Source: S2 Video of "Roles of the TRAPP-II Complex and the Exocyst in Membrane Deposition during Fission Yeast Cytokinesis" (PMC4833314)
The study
The authors image living, dividing Schizosaccharomyces pombe cells and use electron microscopy and mutants to ask where and when membrane is added and removed at the division site, and which factors are involved.

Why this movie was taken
To follow GFP-Syb1 with less interference from signal already at the division site, that signal was photobleached in boxed regions of two cells with constricting contractile rings. Syb1 is a v-SNARE that labels post-Golgi vesicles and compartments; Rlc1-tdTomato (myosin regulatory light chain) labels the contractile ring. No mutation or drug treatment is stated. Single panel, greyscale, one middle focal plane, spinning disk confocal. The opening stills, taken just before bleaching, are DIC, Rlc1-tdTomato and GFP-Syb1, with red boxes on the GFP-Syb1 image marking the regions to be bleached. The GFP-Syb1 time series after bleaching follows: 0.5 s intervals for 2 min, shown at 6 frames per second. Original pixel size 144 nm; no clock or scale bar is visible in the frames supplied. Other, unbleached cells share the field.

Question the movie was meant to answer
After bleaching, does Syb1 signal come to the division site, and if so, where along it and how does it behave there?

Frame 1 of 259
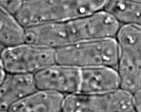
Fission yeast cells are rods that grow at their tips and divide across the middle, where an actomyosin ring constricts while wall synthases behind it build a septum. As the furrow closes, the cell must add plasma membrane and deliver enzymes to it. From other work, post-Golgi vesicles supply both: myosin V can carry them along actin cables, the exocyst and TRAPP-II help tether them, and v-SNAREs such as Syb1 pair with plasma-membrane SNAREs to drive fusion. Endocytosis then retrieves some Syb1, so a Syb1 spot at the division site could be arriving or leaving. Bleaching the Syb1 already there should make newcomers visible, showing whether delivery favours the ring's leading edge or the older furrow membrane near the cell sides.

Here, in DIC, the cells are tightly packed and walled, with granules and rounded organelles in their cytoplasm. One lower cell has a refractile plate spanning its middle, most likely a septum at or near completion; a boundary between two cells in the row above may be an older division. Contrast here comes from refractive index, so neither the ring nor Syb1 vesicles can be identified, and DIC alone cannot tell which cells are constricting. The Rlc1 image must settle that.

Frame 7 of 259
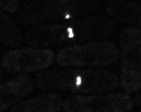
Myosin II shows which cells are dividing: Rlc1 is concentrated in rings at the middle of two whole cells, the lower one with the refractile plate and the longer one two rows above. This is a switch of channel, so it shows state rather than change. A ring cut edge-on by one focal plane gives two spots; the upper cell's pair is joined into a dumbbell and the lower cell's merges into a short bar, each spanning well under half the cell width. Both rings are therefore well constricted, with furrow membrane and septum presumably lying between ring and cell sides.

The earlier reading of a septum at or near completion needs correcting: Rlc1 at its centre suggests that closure is still under way. The paired cells between these two have no Rlc1 focus at their boundary, which fits an older division or simple contact. The single spot in the top cell, off-centre near its side, is probably one edge of a ring only partly in view.

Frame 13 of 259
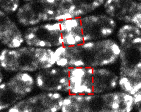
Both dividing cells have concentrated Syb1 at the division site, so post-Golgi membrane has already been directed there. The channel has switched again, so this is a state, not a change. Syb1 extends well beyond the small Rlc1 rings: in the upper cell two large masses flank the ring toward the cell sides, joined by a thin link, and in the lower cell a band crosses the middle and broadens at the sides. This fits Syb1 along the furrow membrane plus vesicles or compartments beside it, but the display is saturated and cannot rank rim against leading edge, or separate old from newly delivered Syb1. The bleach boxes target this pool; an elongated Syb1 structure in the upper cell lies largely outside its box and could survive as a nearby source.

Syb1 also marks cell tips and cytoplasmic puncta, and spares dark areas that are probably nuclei. Its enrichment where the paired cells meet, without Rlc1, favours an older division, though abutting tips remain possible. The top cell has Syb1 near its Rlc1 spot, supporting a third division site.

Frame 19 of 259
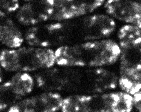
Bleaching has erased the visible Syb1 at both division sites, so this loss is photochemical: the membrane and SNAREs presumably remain, without their fluorescence. Both division planes are now as dark as the cytoplasm beside them, so later signal there would have to be brought in from unbleached pools. This is probably a still taken just after the bleach: 240 frames remain, which is exactly 2 min at 0.5 s.

Those pools differ between the cells. The upper cell keeps the elongated Syb1 structure beside its division site, cut back to the edge of the box, plus several puncta toward both ends. The lower cell has fewer: a punctum near one side, another near one tip and a weaker patch near the opposite tip. Its puncta just outside the box and its diffuse signal have also faded, probably through spread of the bleaching light or exchange during the pulse, though some puncta may have moved. Neighbouring cells retain bright Syb1, so the loss is not general. With fewer labelled carriers, the lower cell may show weaker recovery even if delivery is equal.

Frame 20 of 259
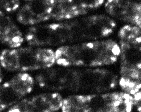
A faint, diffuse Syb1 signal has already come back along both division planes, with no distinct spot. In the lower cell it forms a dim stripe where the dense band lay; in the upper cell it is a haze across the site. Each plane is roughly twice as bright as just after the bleach, while the cytoplasm beside it is unchanged, so this is a local return rather than a brighter image. It is still tiny beside the pool before bleaching. Very small carriers docking, sideways spread of unbleached Syb1 in the furrow membrane, or some recovery of the fluorophore itself could all give it.

More than 0.5 s has probably passed. Syb1 compartments in unbleached neighbours are rearranged as much as they normally are in about 5 s. That also explains the changes in the bleached cells: the upper cell's elongated structure is more compact, its punctum near the opposite side is gone and the one near the tip is stronger, while in the lower cell the punctum near one side has faded and a tip patch has become a compact spot. This is ordinary movement and remodelling, including passage through focus; disappearance alone does not show fusion.

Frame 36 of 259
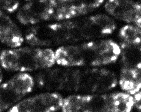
Syb1 at the division sites has hardly advanced over these 8 s. The lower cell keeps the same faint stripe across its bleached middle, at nearly constant strength, so it is a standing low-level signal rather than one just appearing. In the upper cell the haze rises a little and becomes slightly more granular beside the surviving elongated structure. Early docking, lateral spread of Syb1 in the furrow membrane or residual unbleached protein could each explain this. No discrete vesicle can be followed in and seen to stay.

The larger compartments change shape but hold their places: the elongated structure stretches and then compacts, and the one near the opposite tip reorients. They are probably endosomal or trans-Golgi membranes remodelling locally, whereas small puncta come and go. In one unbleached neighbour, Syb1 gradually extends along the tip into a crescent, consistent with carriers gathering there, though fusion is not shown.

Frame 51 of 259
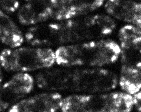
The upper dividing cell now gives the first clear Syb1 return to a division site. Halfway through this 7.5 s interval the granular haze at one side of its furrow gathers into a compact spot, which brightens for about 4 s and stays put, which random passage through focus explains less easily. It lies near the cell side, about 0.8 µm outside where the constricted ring's edge was before bleaching, so the older furrow rim is able to receive Syb1. In the last second it starts to lengthen inward. It is probably a cluster of tethered vesicles or a small compartment. No incoming carrier or bridge to the elongated structure nearby is seen, and fusion is not shown.

The lower cell's faint stripe has not strengthened. Its tip punctum dims into a short streak, while another near one side brightens and then fades, so its unbleached pool remains small. Neighbours have lost only about a tenth of their Syb1 signal, so fading from imaging is not the main reason for the low level here.

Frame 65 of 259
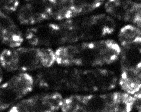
Syb1 in the upper cell extends inward from the furrow rim and resolves into two puncta. Within the first 2 to 3 s of this 7 s interval the rim spot lengthens along the division plane and separates: one punctum stays at the rim and another comes to rest about 1 µm deeper, roughly where the edge of the constricted ring lay before bleaching. Both then hold their places, fading slowly, to the end. Vesicles or a tubule moving along the furrow, or a second arrival at a deeper docking site, would explain this; either way Syb1 is not confined to the rim. Near the opposite cell side two more puncta appear for only 2 to 3 s, one on the plane and one just beside it, like carriers that visit without staying.

In the lower cell, weak patches persist around the middle without building into a band. A punctum appears near the cell side, between the division site and one tip, and remains there for several seconds while fading, so the labelled pool can still supply discrete carriers or compartments, though this one is not seen reaching the site.

The upper cell's larger compartment near one tip spreads from a compact body into an irregular, lobed form without travelling, supporting local remodelling.

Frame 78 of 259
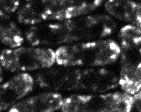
The lower dividing cell now gains its first discrete Syb1 at the division plane. Over the last 4 s a patch appears between one cell side and the middle, lengthens inward by about 0.6 µm and ends as a bright punctum, roughly where the ring's edge lay before bleaching. As it forms, a separate punctum sits about 1 µm to one side of the plane and repeatedly sends a faint tail toward it. That punctum is a plausible source, feeding the furrow through a tubule or small carriers, but no body is seen to cross.

In the upper cell the rim punctum persists while the deeper one fades and then returns at the same place, and weak haze lies near the opposite side. A site that empties and refills fits repeated docking, though a compartment moving through focus would look similar. A faint line also briefly spans much of the width, so sparse Syb1 lies along the furrow as well as at the puncta.

The lower cell's compartment near the same side compacts but barely travels, and its tip punctum becomes a thin streak along the cortex, possibly a tubule or carriers in a row. A compartment in the neighbour between the two cells stretches into a bar, suggesting local remodelling.

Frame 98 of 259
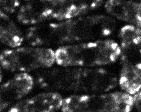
Syb1 at both division sites goes from discrete puncta to weaker, more spread signal over these 10 s. In the upper cell the deeper punctum is bright for about the first 5 s, again where the ring's edge lay before bleaching, and then gives way to a faint line across part of the plane while the rim spot persists. In the lower cell the punctum becomes two beads, which fade as a thin stripe lengthens across much of the middle about 6 to 8 s in before dimming. Spots giving way to a line is what fusion followed by lateral spread of Syb1 would produce. Dispersal of tethered vesicles along the furrow would look the same, and no carrier is seen arriving.

Both cells have now shown puncta at the furrow's inner part as well as nearer the rim, so delivery is not obviously limited to either. The lower cell's tip streak breaks into puncta and re-forms as a shorter streak without approaching the site, and the upper cell's lobed compartment rounds up in place. In the middle neighbour, the stretched compartment remains a single bar.

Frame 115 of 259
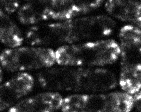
Syb1 keeps a weak presence across both division planes over these 8.5 s, while matching strips of cytoplasm beside each plane stay dark, so this is real return rather than noise. In the upper cell a faint line recurs across the furrow in the second half of the interval and ends as a rim spot plus a second punctum about 0.6 µm deeper, with weak haze on the opposite side and least in the middle, inside where the ring lay. In the lower cell a similar stripe appears at about 4 to 7 s, then breaks into a granular patch between one side and the middle. Sparse vesicles along furrow membrane, or Syb1 inserted there and partly retrieved, would fit.

The upper cell's elongated structure thins and reaches toward the nearby furrow, making it a plausible source, but no carrier is seen crossing. The lower cell's lateral compartment stretches into a strip along the cortex, while a neighbour's large compact body becomes two adjoining lobes; both are probably remodelling, as separation is not shown.

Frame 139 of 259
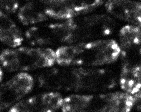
The lower dividing cell now shows Syb1 carriers reaching its furrow. Early in these 12 s two puncta hang about 1 µm to one side of the plane; about 6 s in, they come together, move across and join the plane within roughly a second, leaving a bright short stripe that lasts 2 to 3 s and then loosens into a granular patch. This is delivery up to the furrow, and the loosening fits fusion, dispersal of tethered vesicles or retrieval. The join lies between the rim and the middle, outside the ring's earlier position. The lateral compartment nearer the tip rounds up without approaching.

In the upper cell Syb1 keeps returning along both flanks of the furrow, with a darker centre where the open ring lay. On the stronger side it runs from the rim inward nearly to the ring's edge, so it marks furrow membrane generally rather than its outer edge alone. The elongated structure sends a beaded arm toward this side, stopping about 1 µm short.

In a neighbour abutting the lower cell's tip, the two adjoining lobes move apart and stay separate for about 6 s, so splitting is now more plausible, although a link outside this plane could remain.

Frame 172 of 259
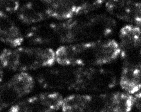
Syb1 at the two furrows stays patchy, but over these roughly 16 s it occupies more of each division plane. In the upper cell the strongest signal lies about 0.8 µm in from one rim, and weak haze fills more of the dark stretch in the middle. Fusion followed by lateral spread would explain this, as would scattered vesicles along the furrow membrane. The beaded arm of the elongated structure breaks into separate puncta, the one nearer the furrow disappears, and one punctum remains farther back; transfer to the furrow is possible but is not seen.

In the lower cell a compact Syb1 body forms beside the plane, about 1 µm away, and persists for some 4 s. It then loosens into small puncta scattered between that position and the plane, while a faint stripe recurs along the plane and ends as a mottled band. A compartment breaking into carriers near the furrow fits, but they are too faint to follow singly. The lateral compartment dims but keeps its place.

The neighbour's separated lobes join, part and merge into a diffuse patch, which weakens the case for true splitting. In the middle neighbour, the bulky tip compartments thin into an arc along the cortex, probably by remodelling, though fading contributes.

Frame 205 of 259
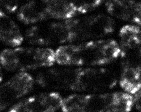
A Syb1 carrier now travels from the upper cell's elongated structure to its furrow. About 3 s into these 16.5 s a compact body leaves the remnant of that structure, covers roughly 1.4 µm toward the division plane in about 3 s, stops beside the furrow's granular signal and fades over the next 2 s. Movement this direct suggests motor transport along actin; in other work on this yeast, exocyst puncta carried by the myosin V Myo52 reach about 1.2 µm/s [PMC3386988]. Its fading could mean fusion, dispersal or loss of focus. Later a punctum emerges on the other side of the plane and drifts about 0.9 µm away over 6 to 7 s, perhaps Syb1 being retrieved, or simply a passing compartment.

Meanwhile Syb1 condenses in the opposite half of the furrow into a persistent cluster. It sits about 1.2 µm in from the cell side, near the earlier edge of the ring, so it is not a rim deposit. In the lower cell, Syb1 forms a fairly clear stripe across the plane midway, which dims, then ends as a compact patch near one side with a faint line extending inward.

In the middle neighbour, the tip arc gathers into one compact body while the rest dims, favouring reversible remodelling.

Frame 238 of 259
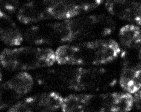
Both dividing cells now hold Syb1 along more of their division planes, with the strongest signal on the inner part of the furrow as well as at the rim. In the lower cell, the signal biased to one side lengthens inward within about 5 s, weakens, then re-forms over the last 5 to 6 s as a thin, beaded stripe reaching toward the middle, with haze on the opposite side. One bead sits at the rim and another about 1 µm deeper, close to where the ring's edge lay. In the upper cell, a faint line joins a persistent cluster to the other side; the cluster lies over 1 µm in from the cell side, and part of it spreads off the plane into one daughter's cytoplasm, so it includes vesicles or a compartment and not only furrow membrane. Vesicles tethered along the furrow, with some fusing and their Syb1 spreading laterally, would explain beads on a line. Delivery is thus not confined to the rim; without Rlc1 in this series, the ring's present edge cannot be placed exactly.

The lower cell's tip patches condense into puncta without travelling to the site. In the middle neighbour, Syb1 at the tip becomes more extended along the cortex, again suggesting local remodelling.

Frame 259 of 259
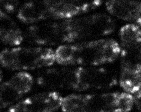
Both dividing cells end with their highest Syb1 return once fading is allowed for. In the lower cell the beaded stripe weakens slightly about midway through these 10.5 s and then, in the last 3 to 4 s, strengthens into an elongated cluster with two peaks, one at the furrow rim and one nearly 1 µm deeper, with haze toward the opposite side. Repeated gathering at the same places fits vesicles tethering there, some probably fusing while endocytosis removes Syb1. In the upper cell a faint line still crosses the furrow, and the cluster in its inner half persists and broadens toward the nearer cell side.

Unbleached neighbours have meanwhile lost about half their signal through imaging. Corrected for that, Syb1 at each site has risen about sixfold from its first faint level, yet it remains well below the level before bleaching, partly because few labelled carriers survived. It lies along the furrow, at the rim and near the ring's earlier edge alike. From other work, TRAPP-II tethers vesicles along the whole furrow and the exocyst mainly at the rim [PMC12574955], which could explain such spread. A few carriers were seen to approach the furrow or join it, but fusion itself was not resolved.

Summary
Fission yeast divide by constricting an actomyosin ring while post-Golgi vesicles bring membrane and enzymes to the furrow; Syb1 helps these vesicles fuse. Before bleaching, two cells had well-constricted Rlc1 rings, about 1.4 and 1.2 µm across (frame 7), and a much broader Syb1 pool at the division site (frame 13). Bleaching erased that fluorescence (frame 19). When the time series starts, probably about 5 s later (frame 20, taken as time 0), both planes already held a faint diffuse signal. At about 12 s the upper cell gained a compact spot at its furrow rim, and by 18 s a second punctum about 1 µm deeper. The lower cell gained its first discrete patch at about 25 to 29 s, and at about 54 s two puncta crossed to its furrow and joined it. At about 79 s a body left the upper cell's elongated structure and moved some 1.4 µm to the furrow in about 3 s. By 120 s both planes carried beaded signal. Allowing for fading, it had risen about sixfold in each cell. Elsewhere, compartments mostly remodelled in place.

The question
Yes, Syb1 comes back to both division sites within 2 min, though to well below its starting level. It is not confined to the rim or to the leading edge. Puncta settle at the rim (frames 51, 259), about 1 µm deeper near the ring's earlier edge (frames 65, 84, 78, 238), and between, joined at times by faint lines. Carriers pause beside the furrow, join it or fade there (frames 127, 184), and clusters gather, loosen and re-form, which fits tethering with some fusion and retrieval. One punctum moved away from the upper furrow (frames 191 to 204), possibly retrieval. Fusion was not resolved, and without simultaneous Rlc1 the ring's edge is known only from before bleaching. A neighbour's bright site beside the upper cell's rim, few labelled carriers and fading limit any ranking of places.

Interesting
1. In both furrows the strongest late Syb1 lies in the half facing the same middle neighbour (frame 259). Delivery may be asymmetric, perhaps following actin cables or uneven septum growth. Confidence is low: two cells, one plane, and in the upper cell the other half was stronger earlier. Imaging Syb1 and actin cables in three dimensions, in crowded and isolated cells, would test it.

2. Syb1 compartments parked about 1 µm or more beside the furrow seem to feed it: one sends a body inward (frames 177 to 184), another pair joins the plane (frames 121 to 127), and a third loosens into small puncta (frames 142 to 172). They may be local stores for late delivery. I am fairly sure of the movements, not of the fusion. Photoactivating Syb1 in one such compartment and depolymerising actin would test it.

3. A Syb1 compartment at the middle neighbour's side holds nearly the same place for about 100 s while dimming, and the lower cell's lateral compartment stays within about 0.5 µm for most of the movie. Some may be cortically held endosomes or trans-Golgi. I am fairly sure of the stability, not the identity. Colabelling with Sec72 and FM4-64, then depolymerising actin, would test this.

